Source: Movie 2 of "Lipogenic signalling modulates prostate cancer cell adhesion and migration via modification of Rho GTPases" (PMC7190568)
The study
The authors lower or inhibit fatty acid synthase (FASN), the enzyme that makes the fatty acid palmitate, in human prostate cancer cell lines and examine the cells' behaviour and Rho-family GTPases.

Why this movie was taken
It shows 1542-CPTX cells (from a radical prostatectomy) stably carrying FASN shRNA sequence A3, plated on Matrigel; Movie 1 is the matching control. Single panel, greyscale transmitted light, with no fluorescent marker described. No clock or scale bar is visible in the frames supplied. The migration assay was imaged every 5 min for 16 h at 37 °C on an Olympus IX71; the 192 frames fit this. In that assay cells were serum starved and given HGF (10 ng/ml in the figure legend, 20 ng/ml in the methods); the movie caption does not say whether HGF was present here. The file is labelled only "movie _shRNA"; the A3 identity comes from the paper's movie list.

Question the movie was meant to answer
How do individual FASN-shRNA cells behave over the recording: do they move, divide, change shape or die?

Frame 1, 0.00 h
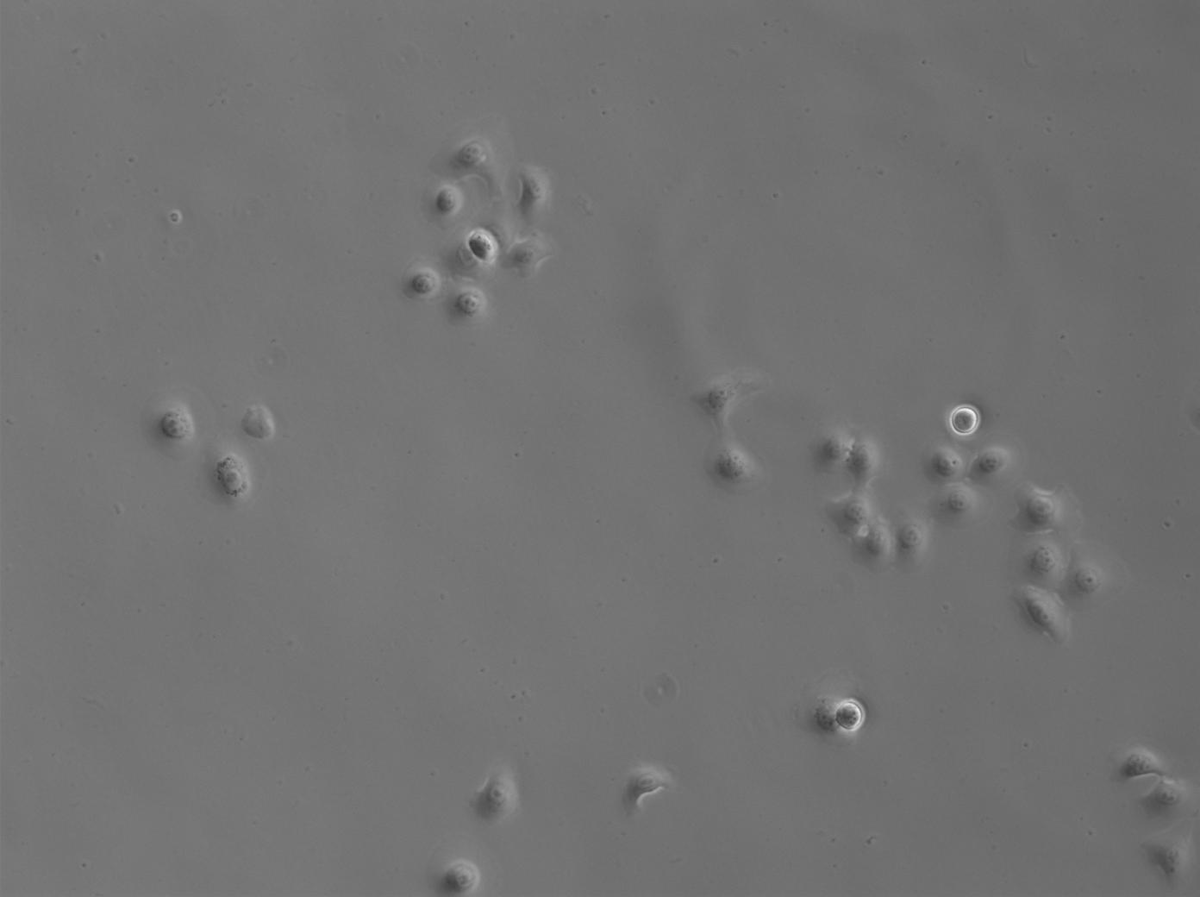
These are human prostate cancer epithelial cells attached to Matrigel, a laminin- and collagen-rich matrix that they grip through integrins. To crawl, such a cell pushes out a thin actin-driven lamella, builds adhesions under it, and pulls its rear forward with myosin; Rho-family GTPases coordinate these steps. FASN makes palmitate, which feeds membrane lipids and can be attached to proteins, including some Rho-family members, to help anchor them to membranes. The shRNA should lower FASN, so the recording asks whether cells short of this enzyme still spread, move, divide and survive; the frame itself cannot confirm the knockdown.

At the start, most cells are attached, singly or in loose groups with much bare matrix between them, so they have room to migrate. Many have a compact, thick body around a granular centre with only a faint skirt of lamella. A few are more polarised: one pair is joined by a thin process, and several have taut, concave edges, which suggests contraction between adhesion sites. A few rounded, highly refractile cells, one of them above the right-hand group and another resting against a flatter neighbour, could be in mitosis, poorly attached or dying; one frame cannot say which, nor show any movement.

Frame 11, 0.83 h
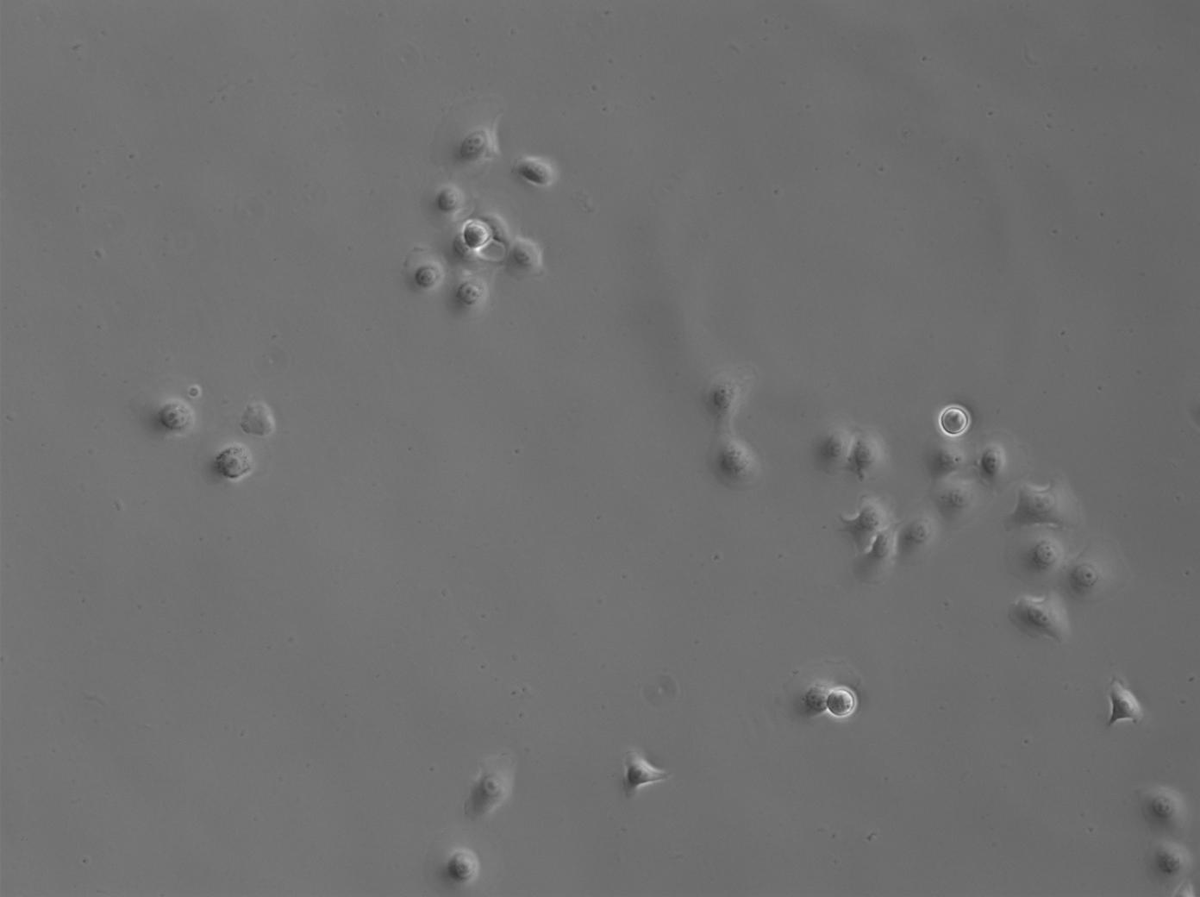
Cells carrying the FASN shRNA can still drive the whole crawling cycle, but over these 50 minutes few of them turn it into travel. One cell near the lower right edge separates from its neighbour within the first 10 minutes and moves more than a body length away, switching between spindle and triangular forms as it goes. That suggests repeated protrusion, adhesion and myosin-driven retraction, with no fixed front. The isolated cell at lower centre remodels just as actively, from crescent to compact to three-pointed, yet gains little ground, so its actin machinery works but its protrusions probably compete or fail to hold.

Most others stay near their starting places while lamellae extend or withdraw: the top cell of the upper cluster widens its skirt, and the upper partner of the tethered pair pulls in its broad edge. The rounded cells remain round without dividing, which neither excludes mitosis nor establishes death. Without the control, slow travel cannot be assigned to FASN loss.

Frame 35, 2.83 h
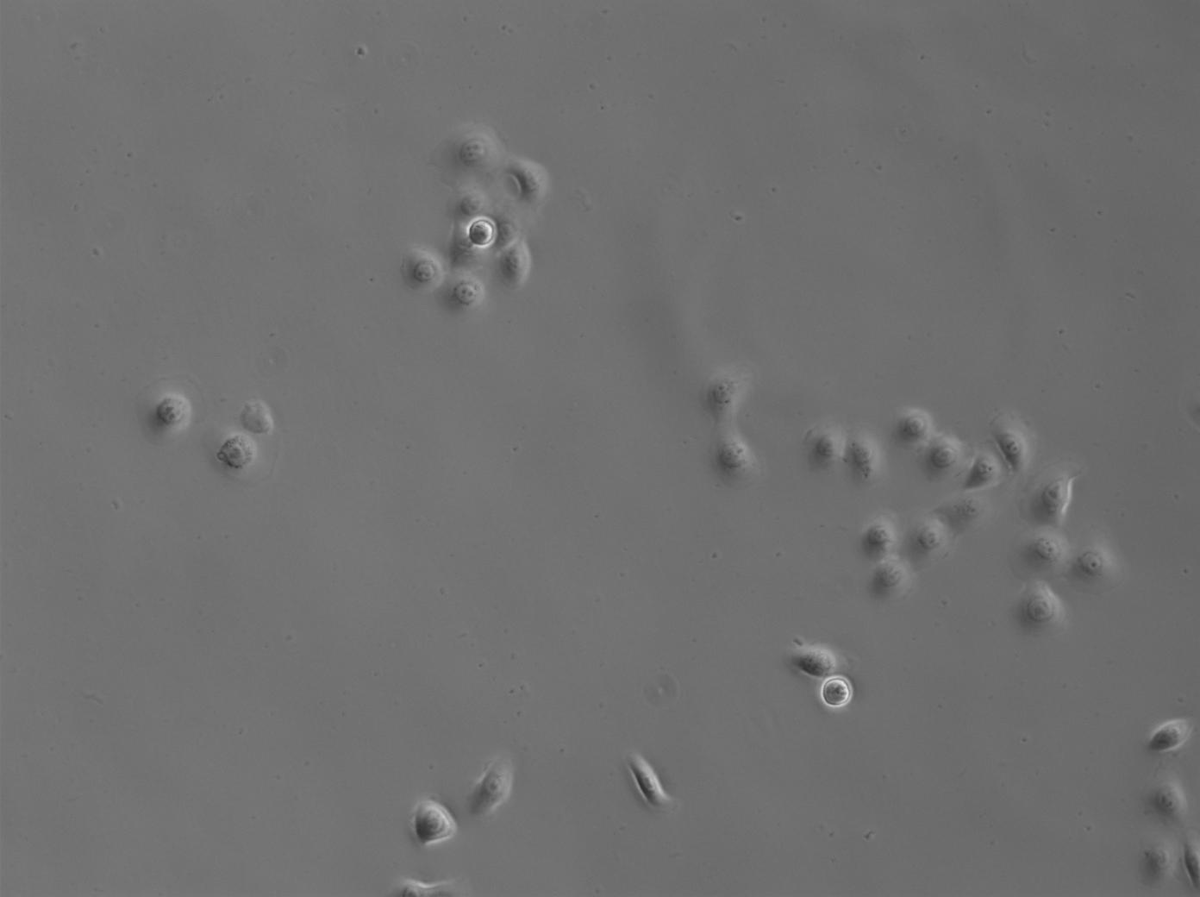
FASN-shRNA cells can still complete division: the rounded cell above the right-hand group was in mitosis. It stays round to 1.17 h, is two unequally flattened daughters by 1.50 h, and by 2.16 h both have spread side by side. The daughters have therefore rebuilt adhesions within about 40 minutes, so enough membrane is available for this division, perhaps from residual FASN, stored lipid or serum lipid taken up earlier. The neighbour below shifts aside and becomes triangular as they settle.

The other two rounded cells, in the upper cluster and beside the flatter cell, have neither divided nor spread in 2.83 h. An ordinary mitosis usually takes about an hour, so arrest, poor attachment or dying is now more likely, though neither breaks up.

Crawling remains restless but short-range. The lower-right cell gains about a body length toward cells at the edge, while the lower-centre cell cycles from three-pointed to rounded to spindle almost in place.

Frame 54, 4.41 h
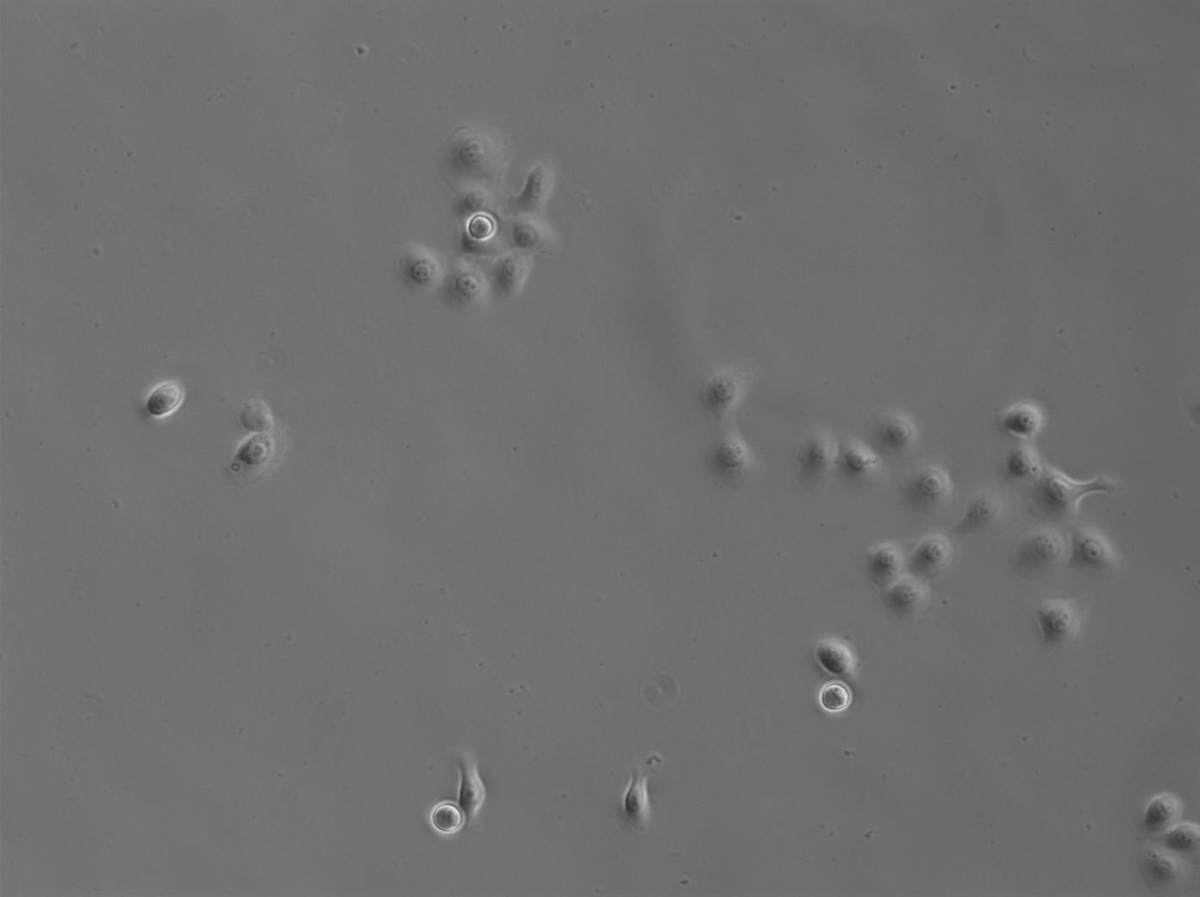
FASN-shRNA cells keep repolarising, and the new protrusions tend to be withdrawn before the body follows. The cell at the outer side of the right-hand group shows this best: its edge bows inward, it becomes a spindle with a long process reaching its upper neighbour by 3.91 h, lets go by 4.16 h, then extends a forked process the opposite way. The rapid release suggests myosin pulling against weak or short-lived adhesions. Similarly, the isolated left-hand cell reaches toward its neighbour at 3.91 h, then withdraws and loses its skirt by 4.41 h. The lower-right cell does make ground, joining a compact trio.

The broad cell at lower left draws in by 3.08 h and is round and refractile from 3.33 h. Having been well spread, it is probably entering mitosis, but after over an hour it has not divided, so detachment or early death remains possible. The two long-rounded cells are unchanged past 4.4 h, making normal mitosis still less likely.

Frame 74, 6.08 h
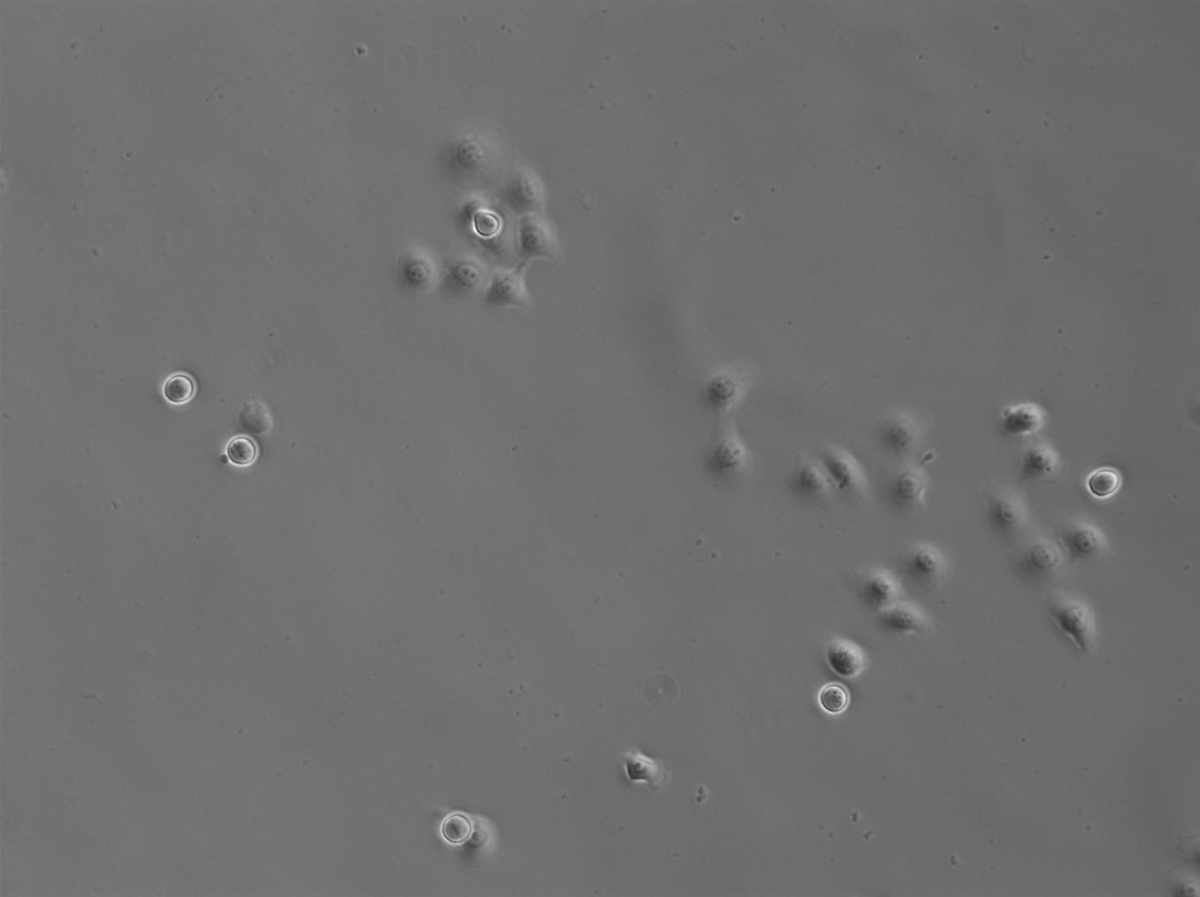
More FASN-shRNA cells are giving up their spread shape, and none of the rounded cells divides in this interval. The isolated left-hand cell is fully round by 4.66 h, so its loss of skirt at 4.41 h was the start of rounding, not simply a failed protrusion. Its larger neighbour rounds between 5.49 and 5.83 h, and the restless outer right-hand cell goes from spread to refractile within 15 minutes after 5.83 h. Such quick rounding suggests adhesion disassembly with cortical myosin contraction, as in mitotic entry, though detachment or early death would look similar. The left-hand cell is already slow at about 1.4 h. The lower-left cell has been round for 2.75 h, so the earlier guess of ordinary mitosis weakens; arrest or detachment is likelier. The original two remain round and intact.

Meanwhile, the lower-right trio travels almost entirely out of view while most other cells hold position, so some cells still achieve net migration.

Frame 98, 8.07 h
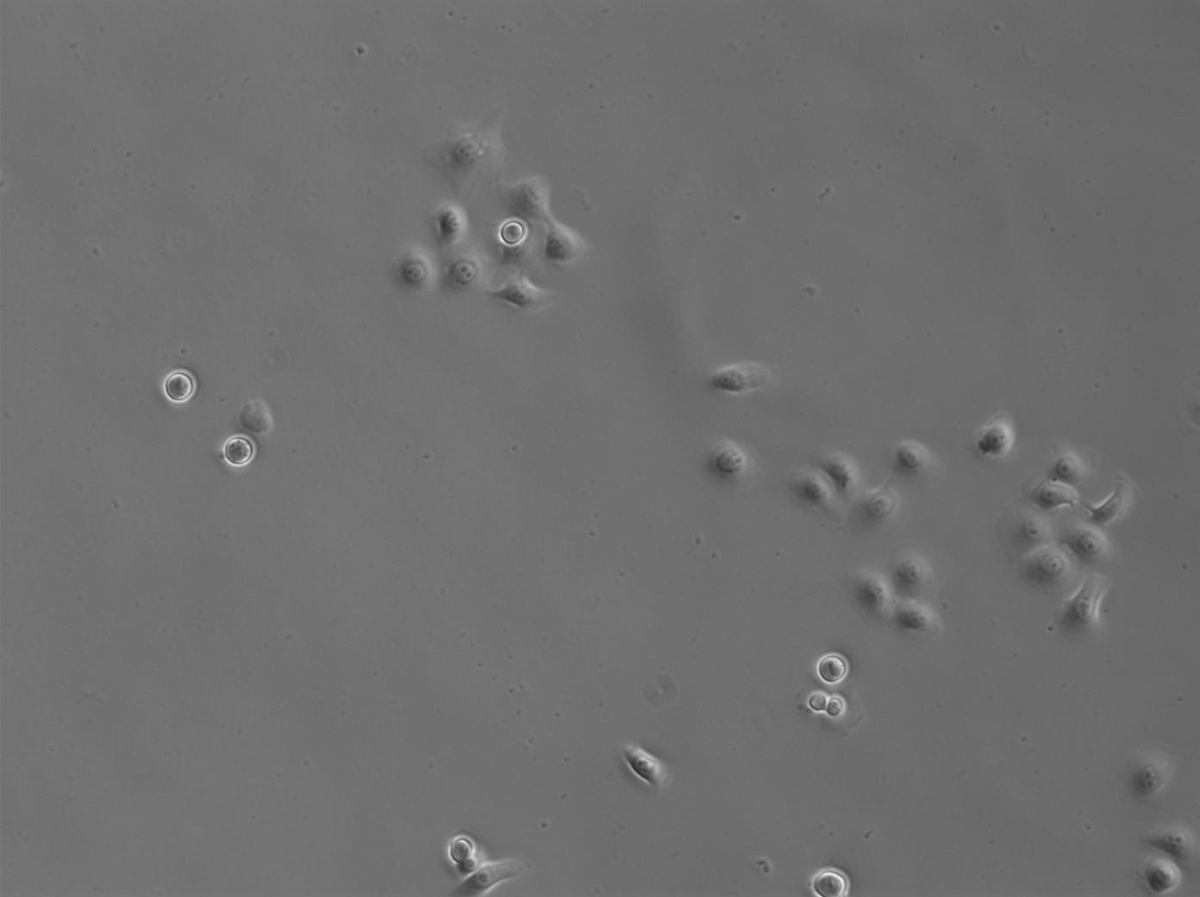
FASN-shRNA cells complete a second normal division here, and two long-rounded cells finally leave the round state. The outer right-hand cell, round since soon after 5.83 h, elongates at 6.74 h as in anaphase, is two daughters by 6.91 h and has flattened daughters by 7.41 h. That is roughly an hour from rounding, so its rounding was mitotic entry, and both daughters rebuild adhesions quickly; by 8.07 h one is already a curved, polarised spindle.

The long-rounded cell beside the flatter neighbour splits between 7.25 and 7.41 h, after more than 7 h, into two near-equal bodies that stay round. Ragged blebs fringe them at first, but a thin skirt surrounds them by 7.9 h, so division after prolonged arrest is now likelier than apoptotic fragmentation. Its neighbour rounds by 6.41 h without dividing. The lower-left cell, round since 3.33 h, blebs violently from about 7.5 h and by 8.07 h is constricted into a larger and a smaller body: either a late, lopsided cytokinesis or early death. Both left-hand cells remain round, making ordinary mitosis unlikely.

Among attached cells, the tethered pair breaks contact by 7.08 h. Cells, probably the departed trio, return at lower right, so their earlier net migration was not sustained in one direction.

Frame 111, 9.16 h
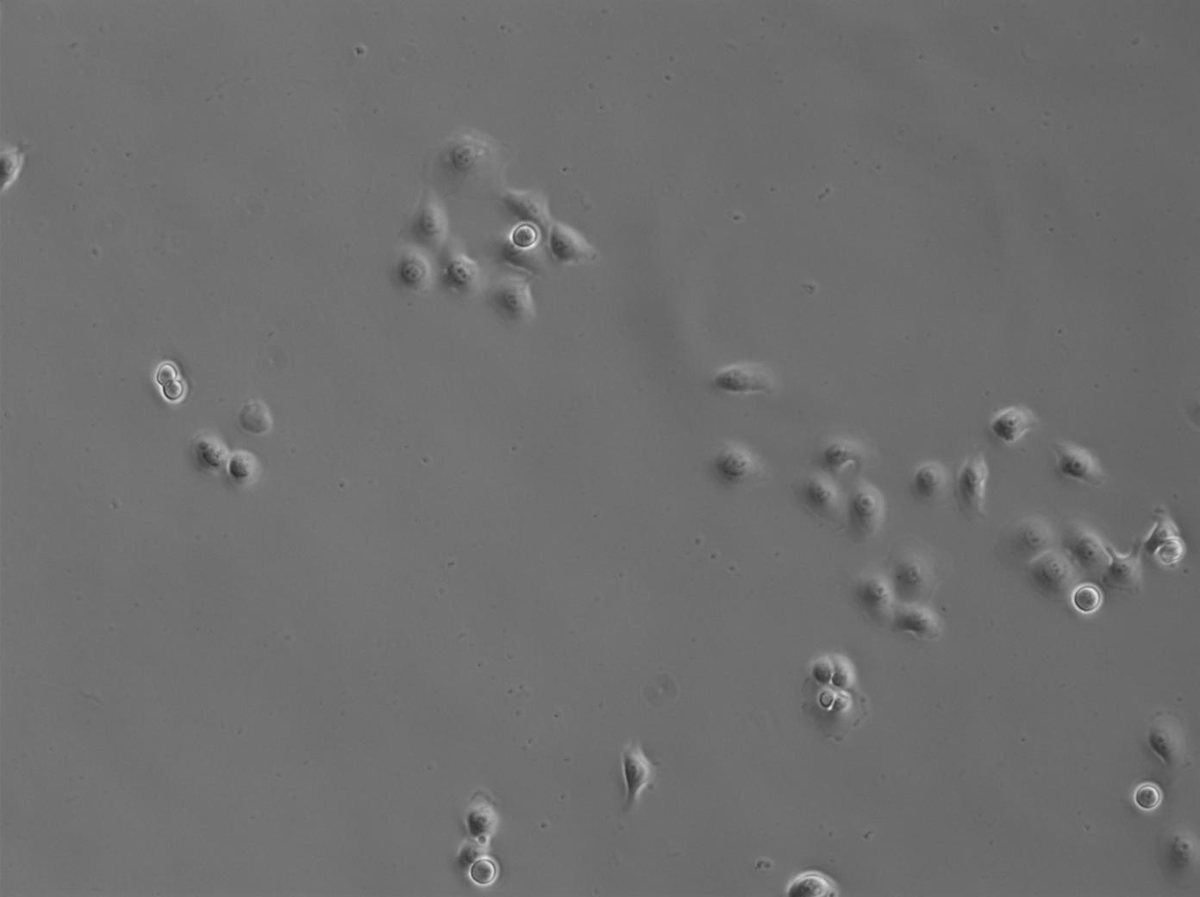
Several FASN-shRNA cells divide after unusually long rounding, correcting my earlier view that ordinary outcomes were unlikely for the two left-hand cells. The lower one elongates at 8.24 h, is two cells by 8.41 h and has flattened daughters by 9.16 h; the upper one splits at about 9 h. The cell beside the ragged pair, round since 6.41 h, divides by 8.66 h and its daughters begin to flatten. The two unequal lower-left bodies both attach by about 8.3 h, so the blebbing there was a late, lopsided division rather than death. These cells were round for roughly 2 to 4.7 h, suggesting delayed mitosis, perhaps from a slow spindle checkpoint. In the matching control movie cells also stay round for about 2 h or more before dividing, so FASN loss need not be the cause. The ragged pair's skirt persists, further favouring late division.

The lowest right-hand cell becomes a spindle, then rounds within 10 minutes, probably entering mitosis; cells at the bottom and lower right round too, by about 9.0 h. Nearby, two cells stretch a tether that breaks by 8.99 h, freeing one to move inward. From about 8.3 h a cell crawls in at the right edge with a refractile, granular body stuck to it, probably a dying neighbour. The upper-cluster cell remains round past 9 h.

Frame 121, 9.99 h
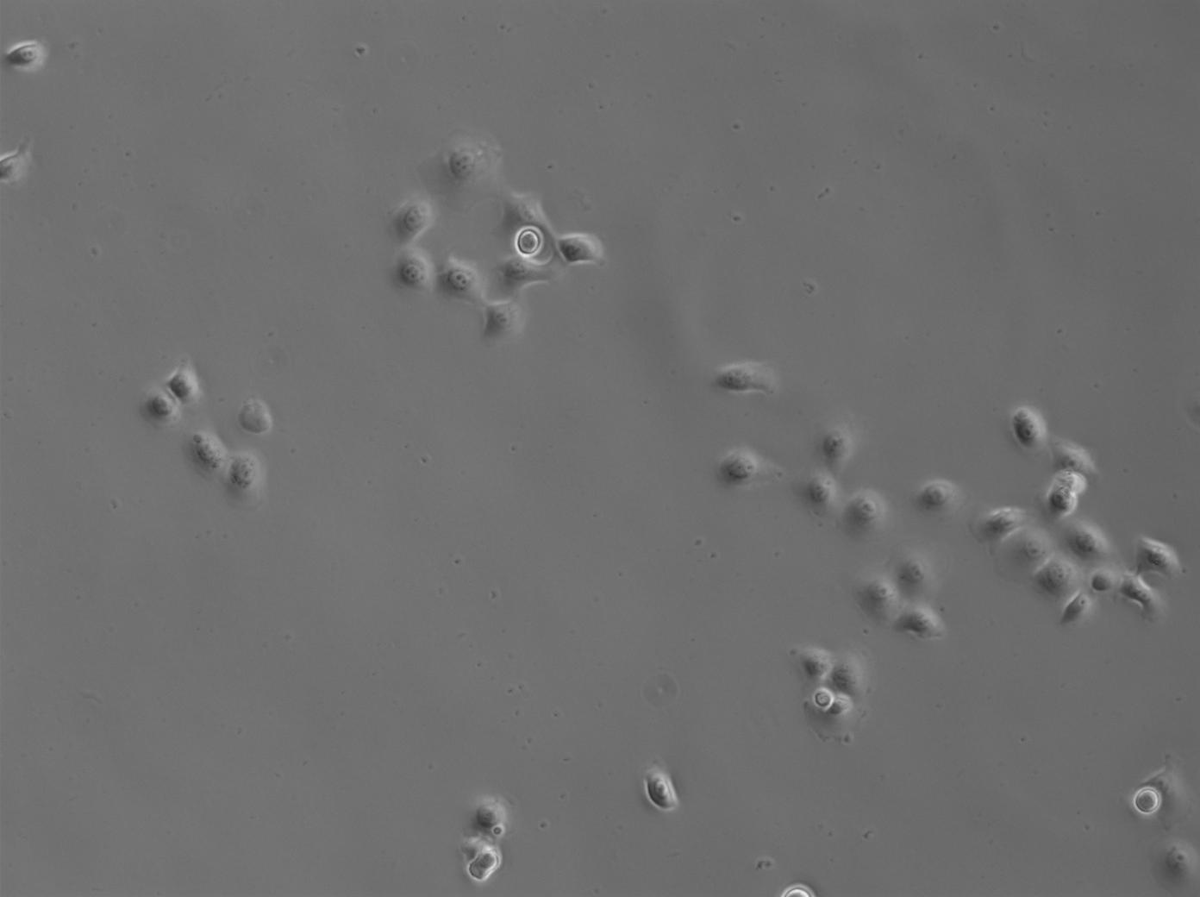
FASN-shRNA cells complete another division on an ordinary schedule. The lowest right-hand cell, round since shortly before 9.16 h, pinches in two at 9.57 h, and its daughters have begun to flatten by 9.99 h. Slow mitosis is therefore not universal here. The daughters of the late-dividing upper left-hand cell spread too, so long rounding did not prevent re-adhesion. The bottom cell, round for about an hour, turns two-lobed by 9.99 h, probably starting cytokinesis.

Near the right edge, the crawling cell and its attached refractile body, both now rounded, move inward as a pair by more than a body length between 9.32 and 9.74 h, then settle against an attached cell. They have been joined since they came into view at about 8.3 h and only one of the two is granular, so this is not a fresh division; the granular partner is probably a dying cell being towed. Nearby, a spindle cell stretches a long thin process, retracts it by 9.74 h and moves the opposite way into the cluster below, fitting myosin-driven tail release. The round cell in the upper cluster persists near 10 h, and one body of the ragged pair stays round, leaving its fate open.

